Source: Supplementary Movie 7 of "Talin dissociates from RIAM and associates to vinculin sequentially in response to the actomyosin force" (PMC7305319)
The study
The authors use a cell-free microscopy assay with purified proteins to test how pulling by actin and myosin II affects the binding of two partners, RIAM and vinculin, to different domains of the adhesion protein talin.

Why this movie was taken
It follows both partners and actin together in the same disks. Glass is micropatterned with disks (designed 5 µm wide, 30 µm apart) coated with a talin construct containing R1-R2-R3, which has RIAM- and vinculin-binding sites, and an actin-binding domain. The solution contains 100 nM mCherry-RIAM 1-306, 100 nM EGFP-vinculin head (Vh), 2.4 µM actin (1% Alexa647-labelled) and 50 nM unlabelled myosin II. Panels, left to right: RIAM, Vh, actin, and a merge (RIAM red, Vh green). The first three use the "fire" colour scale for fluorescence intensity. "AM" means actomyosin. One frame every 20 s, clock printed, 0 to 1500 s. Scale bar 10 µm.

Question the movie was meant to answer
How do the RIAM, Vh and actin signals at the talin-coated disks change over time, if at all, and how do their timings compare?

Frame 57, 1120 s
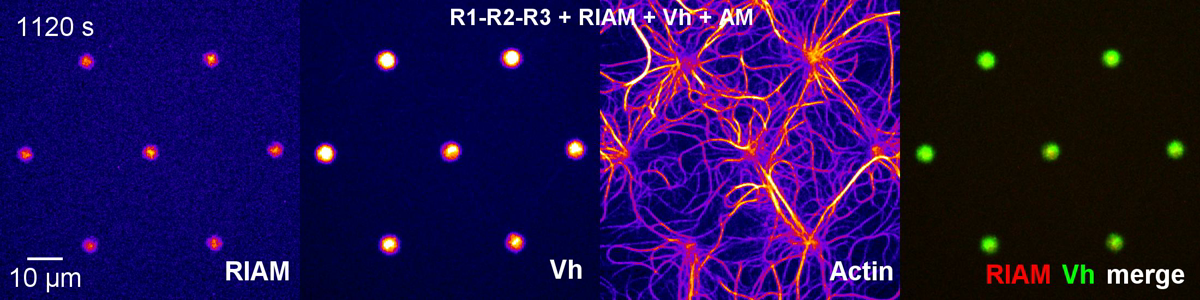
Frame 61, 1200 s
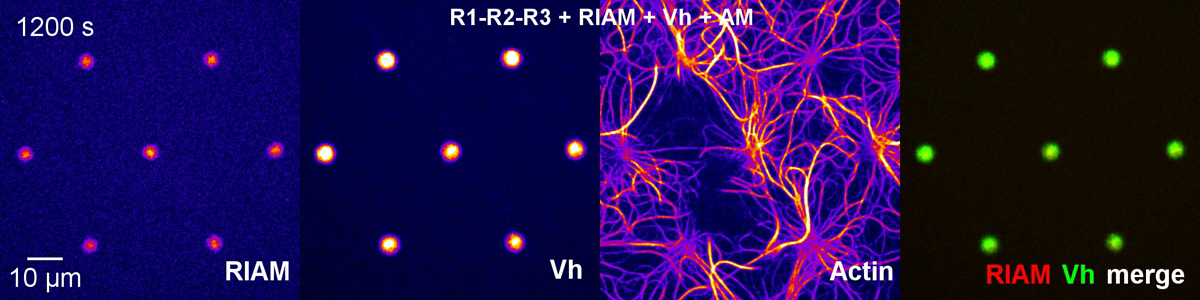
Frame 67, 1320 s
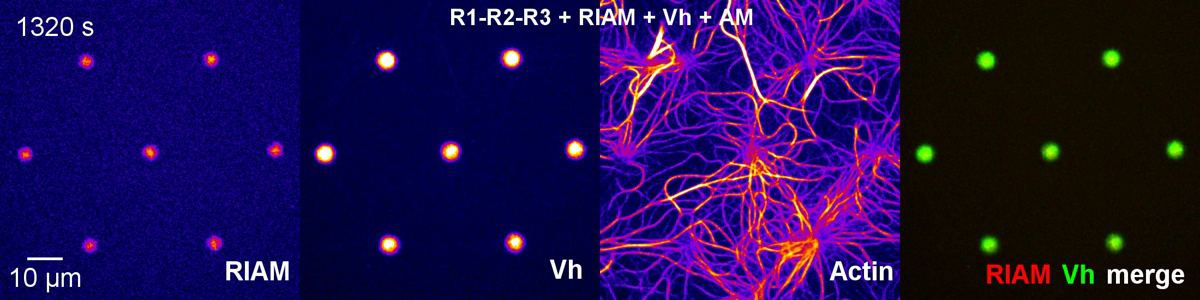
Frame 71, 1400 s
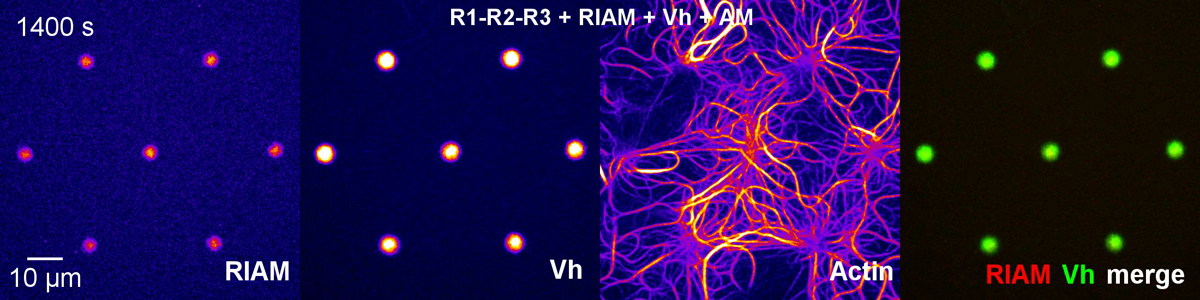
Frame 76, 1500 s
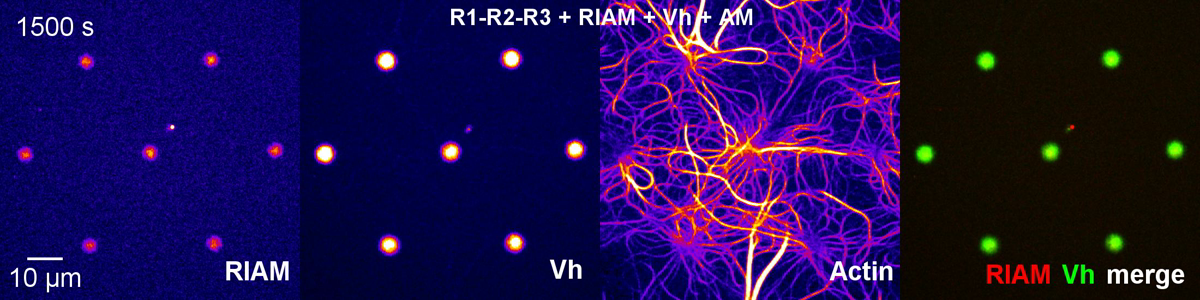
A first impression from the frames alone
Late inversion of the aster: the disk core becomes actin-poor with fine filaments while thick bundles lie outside it. Seen: from 200 to about 760 s the brightest actin sits on the disk itself. By 1400-1500 s the lower-right disk is a dim core with thin radiating filaments, and very thick bundles pass beside or away from it. Vh there still climbs. Inference: myosin may strip or coalesce filaments off the talin over time, or Vh-bound, unfolded talin may hold bundles less well. If so, high vinculin-head occupancy and actin retention could become opposed. Vh lacks the tail that would normally reinforce the actin link.

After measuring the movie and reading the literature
Actin gathers on talin spots, then thins out
Actin first piles up on talin-coated spots and later thins relative to the cables around them, and up to 1200 s this looks the same in one film without the vinculin fragment, so the fragment is probably not needed; later times were not filmed without it.

What cannot be settled comes first. The film without vinculin head stops at 1200 s, before the deepest loss; there is no z-stack and myosin is unlabelled. Each condition here is one field.

Talin-coated disks first act as collecting points for actin. By 260 s they hold compact asters about four times brighter than their surround; by 1500 s the mean core-to-ring ratio is 1.20, down in 7 of 7 disks. The reader saw a real change, but "inversion" fits 1 of 7 disks, lower right (0.88). The central disk never falls below 1 after 1200 s.

The fall has two parts. Until about 1000 s the disks keep their actin while the surround fills. Afterwards the disks themselves dim, in 7 of 7, to a mean 0.69 of plateau, while the field stays about level. Uniform bleaching or display scaling does not explain that; selective bleaching is not excluded. The lower-right disk is dim at frame 64, bright at 66, holds bundles only at one side at 68-73, and ends with thin radial filaments: the loss is episodic.

The reader offered two causes. Coalescence and stripping of bundles is visible; that myosin does it is untested. The other, weakening by bound vinculin head, has a partial control. Movie 4, same talin and RIAM without vinculin head, follows nearly the same contrast path to 1200 s, with no difference found at three times, 7 disks each. Movie 5, R11 without vinculin head, loses core actin itself, 138 to 98. Movie 8, R11 with strong vinculin-head binding, ends at 4.3.

Some results lean the other way. Movie 4's core falls only to 0.92, with 2 of 7 disks up, and none inverts. Movie 3, with little vinculin-head gain, hardly loses core actin (182 to 173). Movie 1, same talin with vinculin head but no RIAM, levels off near 2.4, so deep equalisation is not general: it was reached only in the main movie. I put 85% on vinculin head not being needed for the contrast fall, about 70% for the late core loss.

The paper knows part of this: actomyosin "self-organizes transiently" but stays at least 1000 s, and the Fig. 4b kymograph shows the central band becoming indistinct. Its actin curve stops near 800 of 1500 s (Fig. 4d). What remains new is the late numbers and the comparison to 1200 s. The mild lesson: vinculin head keeps climbing after actin begins to leave, so late binding is not a gauge of current actin. The deciding test is a no-vinculin-head film beyond 1500 s with z-stacks.

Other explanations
(1) Vh-locked, unfolded talin holds bundles less well. For: Vh rises while core actin falls in the main movie; Movie 3 (R7-R8, little Vh gain) hardly loses core actin (182 to 173), though its actin also arrives much later; no disk in the no-Vh Movie 4 went below ratio 1 in any frame from 300 s, though it ends at 1200 s, before nearly all main-movie cases. Against: same course without Vh to 1200 s, and core loss without Vh in Movie 5; Movie 8 (R11, strong Vh) ends at 4.3; Movie 1 (same R1-R2-R3, Vh, no RIAM) levels off near 2.4 at 2400 s; disks with more Vh keep more contrast (Spearman 0.79, P=0.036, n=7, uncorrected, Vh near display ceiling), while Vh against fractional core loss gives nothing (0.21, P=0.64). About 10%. 
(2) Bleaching or display rescaling. Field stays level in the main movie, and gain cannot reorder bright places; slow-turnover core actin could still bleach selectively. In Movie 8 the field falls too (52 to 32), so bleaching or depletion is possible there. About 10% as a contributor. 
(3) Bundles rise out of focus. Glass stays in focus; actin height untested. Possible form of the favoured account. 
(4) Random bundle crossings. Explain scatter and which disk inverts, not the fall in 7 of 7. 
(5) RIAM weakens anchoring. Movie 1, without RIAM, also falls 8.0 to 2.4, but not to about 1, so a RIAM contribution to depth is not excluded; different day, dye and amount of actin on disks.

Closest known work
Nearest opened: PMC7305319 (source; opened). Same experiment; states transient self-organisation and shows the late loss in a kymograph. Left as new: only the late numbers and the with/without-Vh actin comparison to 1200 s. PMC7846802 (opened by passages): myosin widens bundles and opens pores on a VASP-tethered bilayer in methylcellulose, and cites bundle rupture by skeletal myosin; same kind of rearrangement, but non-muscle myosin, other tether, no talin disks, no core loss. PMC12757075 (opened by passages): later same-lab junction reconstitution; passages returned did not address disk actin loss. PMC3916842, Ciobanasu 2014 (not available): title only, talin-vinculin complex reinforces actin anchoring; same lab assay, unread, so prior description there is not excluded. PMC11532549, PMC4686655: abstract openings only.

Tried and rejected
A check had one misplaced disk each in Movies 1 and 8; centres were refined and remeasured. In Movie 3 two edge disks lie under printed text and one centre was poor, so its numbers are indicative. Movie 1 and 3 cores touch the display ceiling, which can hide loss. My first draft misquoted the central-disk ratios; corrected to 1.68, 1.49, 1.08. Late Vh against fractional core loss: no relation (0.21, P=0.64). Frame-to-frame actin change is never near zero, so no repeated frames. The same measure finds the early aster (about 4), so late low values are not a blind detector. Movies 2, 6, 9, 10 not opened.

